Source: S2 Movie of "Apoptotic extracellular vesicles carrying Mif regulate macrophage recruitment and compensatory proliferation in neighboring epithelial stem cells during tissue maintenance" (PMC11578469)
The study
The authors kill a scattered subset of basal epithelial stem cells in the two-layered tail fin epidermis of living zebrafish larvae, and ask how the dying cells and the vesicles they form affect healthy neighbouring stem cells and macrophages. The targeted cells express nitroreductase fused to mCherry (NTR-mCherry); 4 h of metronidazole in 4-day-old larvae makes these cells undergo apoptosis, and the drug is then washed out.

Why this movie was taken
It is part of the basic description of the ablation system. Green is tp63:EGFP, marking basal epithelial stem cells; magenta is NTR-mCherry, marking the targeted cells and material derived from them, including apoptotic vesicles. Single panel, confocal z-stacks, one frame every 15 min. The printed clock (hh:mm:ss) runs from 0 to 5 h over 21 frames, although the caption says imaging lasted 12 h; the time since drug treatment at clock zero is not stated. Scale bar 25 µm.

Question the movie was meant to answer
What happens over time between the green stem cells and the magenta material near them?

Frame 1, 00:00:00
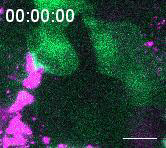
The larval tail fin epidermis is two cells thick: a surface periderm seals the fin from the water, and beneath it basal stem cells, which depend on the transcription factor p63, divide to maintain the sheet. Here a scattered subset of basal cells carried NTR-mCherry, and nitroreductase turned metronidazole into a DNA-damaging toxin only inside them. In other epithelia, apoptotic cells are often extruded. In this fin, earlier work found dying basal cells trapped between the two layers instead, where basal stem cells engulfed vesicles and macrophages engulfed larger corpses (PMC6400930). The experiment asks what passes here between the surviving stem cells and the debris.

At clock zero the targeted cells already appear to be dying or dead: NTR-mCherry sits in a chain of dense, lobed masses, the uppermost about 26 by 14 µm, with bodies of a few micrometres scattered around, rather than in flat, sheet-like cells. Masses this large could be clumped corpses or debris-laden macrophages. Several tp63:EGFP stem cells are broad and smooth-edged, so probably healthy. One abuts the uppermost mass, and the two markers overlap along that border. This could be close contact, early engulfment, the dying cell's own EGFP, or stacking between the layers. The weakly labelled areas between stem cells may be low-expressing cells rather than gaps. No uptake can be claimed yet.

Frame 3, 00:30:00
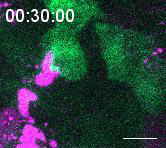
The material at the stem cell border is still changing shape, and the upper NTR-mCherry mass now sits a few micrometres further inside the outline of its tp63:EGFP neighbour. The whole tissue shifted together, so only relative movements count. The overlap has sharpened into a notch between the mass's two lobes and has persisted through the half hour, making a chance brush less likely. The stem cell could be wrapping the debris, or the mass could be sliding over or under it; most of the mass remains outside, so uptake is not shown.

The next mass has bent from a club into a hook, and its gap from the upper one has opened from about 2 to 7 µm. Such reshaping could be cortical actomyosin contracting in a dying cell, as in other apoptotic cells, neighbours pushing, or movement of a debris-filled macrophage. Small vesicles elsewhere have rearranged, but cannot be followed individually. The healthy stem cells keep their shapes, and none divides.

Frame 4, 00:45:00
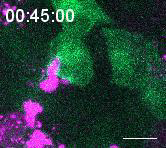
The stem cell and the upper NTR-mCherry mass remain attached, and their contact is being reorganised. Allowing for tissue drift, the two moved nearly together. The concentrated overlap in the notch has thinned to a rim, and faint tp63:EGFP-like signal now borders the upper lobe on both sides, where before it was mainly on the stem cell's side. That would fit a thin stem cell flap starting to enclose the lobe like a phagocytic cup, but an edge lying above or below it would look similar in this view. The lower lobe is still outside, so engulfment remains unproven.

The mass's corner has become a dimmer arm along the stem cell's lower edge, perhaps drawn out by adhesion or extended by a macrophage carrying the debris. The next mass has thickened from a hook into a blunt head and shifted about 4 µm away, widening the gap. Such movement suits a motile phagocyte, though contraction or neighbours' pushing could also cause it. The stem cells themselves keep their shapes.

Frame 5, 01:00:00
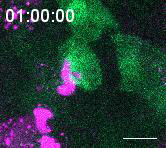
The stem cell next to the upper mass now appears to contain a small piece of debris, the strongest sign of uptake so far. An NTR-mCherry body roughly 5 µm across lies within the cell's outline, with tp63:EGFP on all sides and a zone of mixed signal toward the parent mass. EGFP is weak where the body sits, as expected if a vesicle in a phagosome displaces cytoplasm, although debris pressed into the cell from above or below could look similar.

The dim arm along the cell's lower edge has disappeared, so its tip was probably pinched off or wrapped, but 15 min between frames hides that step. A macrophage pushing a process into the cell remains possible. The large mass has also shifted a few micrometres toward the stem cell beyond tissue drift, and stays mostly outside. The EGFP-like border on its far side has largely gone, weakening the earlier idea that a flap was enclosing the whole lobe.

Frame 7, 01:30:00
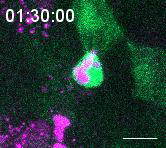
The stem cell beside the upper mass has abruptly rounded up, hauling the debris with it, and now appears to hold nearly all of it. At 01:15 it was still spread and the mass mostly outside, though a small tp63:EGFP patch had appeared on the mass's far side. By 01:30 the cell has shrunk from roughly 28 by 39 µm to 24 by 28 µm as its free lower edge pulled back about 7 µm. The mass tilts and jumps about 12 µm toward the neighbouring stem cell beyond tissue drift, leaving the next mass behind, so the two are mechanically coupled. An EGFP-rich rim surrounds both lobes. That favours engulfment, although with EGFP still bright over much of the mass, a rounded cell stacked on adherent debris could look similar. The small NTR-mCherry body stays inside and rides along.

EGFP brightens in this cell alone, so its cytoplasm has probably been gathered into a thicker shape. Its tapered tip still points toward the neighbouring stem cell, suggesting it pulled in its edges while staying tethered. Cortical actomyosin probably drives this. The rounding could be preparation for mitosis, early death or extrusion, and no division is visible yet. Nearby stem cells remain spread.

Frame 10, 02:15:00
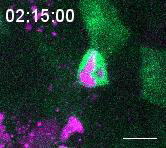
The stem cell keeps its large NTR-mCherry cargo for 45 min while a smaller body travels through its cytoplasm, which strengthens the case for uptake. This body, about 5 µm across and ringed by tp63:EGFP, leaves the tapered end, sinks about 12 µm toward the opposite side by 02:00, then moves partway back. It shifts independently of the large mass yet stays within the cell, as a phagosome carried on the cytoskeleton might, though cytoplasmic flow or a vesicle sliding over the cell remains possible.

The large mass settles back about 4 µm after its jump and keeps its two-lobed shape and strong signal, so no clear breakdown is evident. EGFP now dims over both lobes, as expected if the cargo displaces cytoplasm rather than merely lying above or below it. The rim outside the lower lobe, clear at 01:30, has thinned until that lobe nearly reaches the cell edge, so enclosure may be incomplete or very thin there.

The cell stays compact and bright but becomes a teardrop, its tip against the neighbouring stem cell. Neither division nor fragmentation follows, making mitotic rounding less likely. The separate mass bends and thins away from the body below, consistent with a motile phagocyte.

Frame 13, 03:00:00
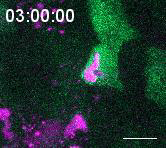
The stem cell re-spreads while keeping its NTR-mCherry cargo, so its rounding was a reversible change of shape rather than early death, extrusion or mitosis. It is still compact at 02:30, but by 02:45 it has flattened and regained a broad border with the stem cell above. By 03:00 it has extended a pointed lower corner, and its base has widened from about 24 µm at 02:30 to 30 µm. Its EGFP dims towards its neighbour's level as it spreads, probably because the cytoplasm is thinner rather than because tp63 activity fell. Relaxed cortical tension and renewed adhesion could drive this.

A thin EGFP rim now follows much of the lower lobe's outer edge, favouring more complete engulfment, though stacking remains possible. The upper lobe narrows, the whole mass shortens from roughly 27 to 22 µm, and its projected area falls by about a fifth to a quarter. This could reflect compaction, rotation or early processing; its strong signal argues against extensive degradation. The small body moves against the mass and settles in its notch, perhaps as phagosomes docking, but fusion is not shown. The separate mass barely changes shape.

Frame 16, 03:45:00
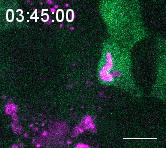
The stem cell keeps flattening back into the sheet with its debris still aboard. Its tp63:EGFP dims further, though it stays somewhat brighter than the neighbouring stem cell, and the lower corner has thinned and reached about 5 µm further, to near the stem cell across the dark gap. Protrusion driven by actin is the probable cause, perhaps to cover ground left by lost cells. Apparently taking up a dead neighbour has not stopped it behaving like spread epithelium.

The large NTR-mCherry mass stays about 21 µm long and bright, so the earlier shortening has nearly stopped. This does not rule out an acidified phagosome, because mCherry fluorescence persists in lysosomes (PMC3931630). The separate mass, outside any labelled stem cell, loses about a third of its signal over the same 45 min, far more than the stem cell's cargo; bleaching alone should not single it out, but digestion, dispersal or a shift in depth could. EGFP now borders more of the upper lobe's outer side, favouring enclosure, though stacking remains possible. The small body rounds up, then stretches to roughly 7 µm while touching the notch. It remains dimmer and distinct, so docking is plausible but fusion is unsupported. No division occurs.

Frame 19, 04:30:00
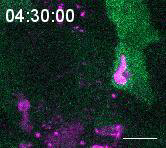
The stem cell still carries its cargo while reshaping its leading corner. The faint corner does not lengthen overall, staying about 32 µm from the debris, but it turns about 5 µm further from the upper stem cell neighbour and fills with tp63:EGFP. A thin actin-driven protrusion thickening with cytoplasm would look like this, although no closing of a gap is shown. The large NTR-mCherry mass stays about 21 µm long and bright within its EGFP border, so retention continues without visible breakdown.

The small body rounds up by 04:00 with a narrow space separating it from the mass, then tucks back into the notch by 04:30. This reversible contact suggests tethering or crowding of phagosomes; fusion is still unsupported.

The separate mass behaves very differently. It fades and shrinks through 04:15, then swings into an elongated shape, and its bright head travels about 11–13 µm beyond tissue drift within 15 min. The movement favours a motile, debris-filled phagocyte, probably a macrophage, over a passive corpse, and the fading would fit digestion there, though without a macrophage marker, pushing by neighbours and a shift in depth remain possible. No stem cell divides.

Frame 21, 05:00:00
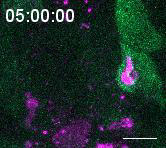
The stem cell ends the movie spread within the sheet with its debris aboard, best explained by engulfment. Its tp63:EGFP rim has thickened to about 5 µm beneath the lower lobe and widened along its outer side, strengthening the case for enclosure, although one view cannot exclude stacking. The far corner reaches roughly 4–5 µm further from the cargo, all after 04:45, and now meets the edge of the view, so its full extent is not seen. Probable actin-driven spreading thus continues alongside retention.

The large NTR-mCherry mass remains bright and about 21 µm long, so neither expulsion nor obvious breakdown has occurred. The small body slips outward along the lobe at 04:45, then returns as a dim ring bordering a dark space in the notch. A fluid-filled phagosome would look like this, but fusion remains unproven.

The separate mass's head moves more slowly, only about 4–7 µm in half an hour, and its trailing end looks detached, consistent with a phagocyte retracting its tail or simple fragmentation. It is now much fainter than the stem cell's cargo. No stem cell has divided over these 5 h.

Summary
Basal stem cells maintain the fin epidermis, and here nitroreductase turned metronidazole into a toxin that killed a scattered subset. The survivors must keep the sheet intact while the debris is cleared. At 00:00 a spread tp63:EGFP stem cell touches a two-lobed NTR-mCherry mass at its border. The contact reorganises by 00:45, and a small body appears inside the cell's outline at 01:00. Between 01:15 and 01:30 the cell abruptly rounds up and hauls the mass about 12 µm with it, so that nearly all of the mass then lies within its outline. It stays compact until about 02:30, while the small body moves independently of the mass. From 02:45 it re-spreads against its stem cell neighbour, probably by actin-driven protrusion, and by 05:00 it has a long pointed corner. The mass shortens from about 27 to 22 µm by 03:00, losing roughly a third of its projected area from 01:30, then stays bright and near that size. A separate mass outside labelled stem cells changes shape and position, especially after 04:15, as a debris-filled macrophage might, and loses about three quarters of its signal after 01:30. No stem cell visibly divides or dies.

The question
A stem cell appears to engulf NTR-mCherry debris from a neighbouring dying cell and keep it for at least 3.5 h. The movie answers this partly, though persuasively. The mass is mostly outside at 00:45, inside a compact cell at 02:15, and still carried in the re-spread cell at 03:45 and 05:00; the decisive step falls between 01:15 and 01:30. The mass moving with the rounding cell, EGFP dimming over the cargo while the cell is compact, and retention through re-spreading make chance stacking less likely, but only a side view in depth could exclude it. Earlier work in this fin saw p63-positive cells engulf apoptotic bodies and more p63-positive cells dividing at 20 h after drug removal (PMC6400930). The movie shows one clear event and neither complete digestion nor division, and 5 h may be too short for division, so frequency, cargo fate and any effect on proliferation remain open.

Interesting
1. The stem cell rounds up as it takes in the mass, then re-spreads over more than an hour. Ingesting large cargo may require a temporary rise in cortical tension and loss of adhesion. I am confident of the shape change but not of its cause. Faster imaging of actin, myosin and E-cadherin reporters, with myosin inhibition, would test this.

2. The small body moves apart from the large mass, repeatedly returns to its notch, and ends as a dim ring around a dark space while the mass stays bright; the separate mass outside the stem cell fades much more. Phagosomes of different size, or in different cell types, may process cargo at different rates. My confidence is moderate for the movement and the fading, low for maturation, since depth shifts could also dim a mass. PI3P, Rab7 and LysoTracker markers with a pH-sensitive cargo label and a macrophage marker would test it.

3. A broad, dim NTR-mCherry area with bright puncta persists near the moving masses, loses only about a fifth of its signal after 01:30, and looks smooth-edged at 05:00. It could be a surviving low-expressing target cell that is itself taking up debris, since the study's macrophage movie shows similar dim, flat cells beside debris after metronidazole, or a late dying cell. My confidence is low. Membrane and caspase reporters, with longer tracking, would distinguish these.

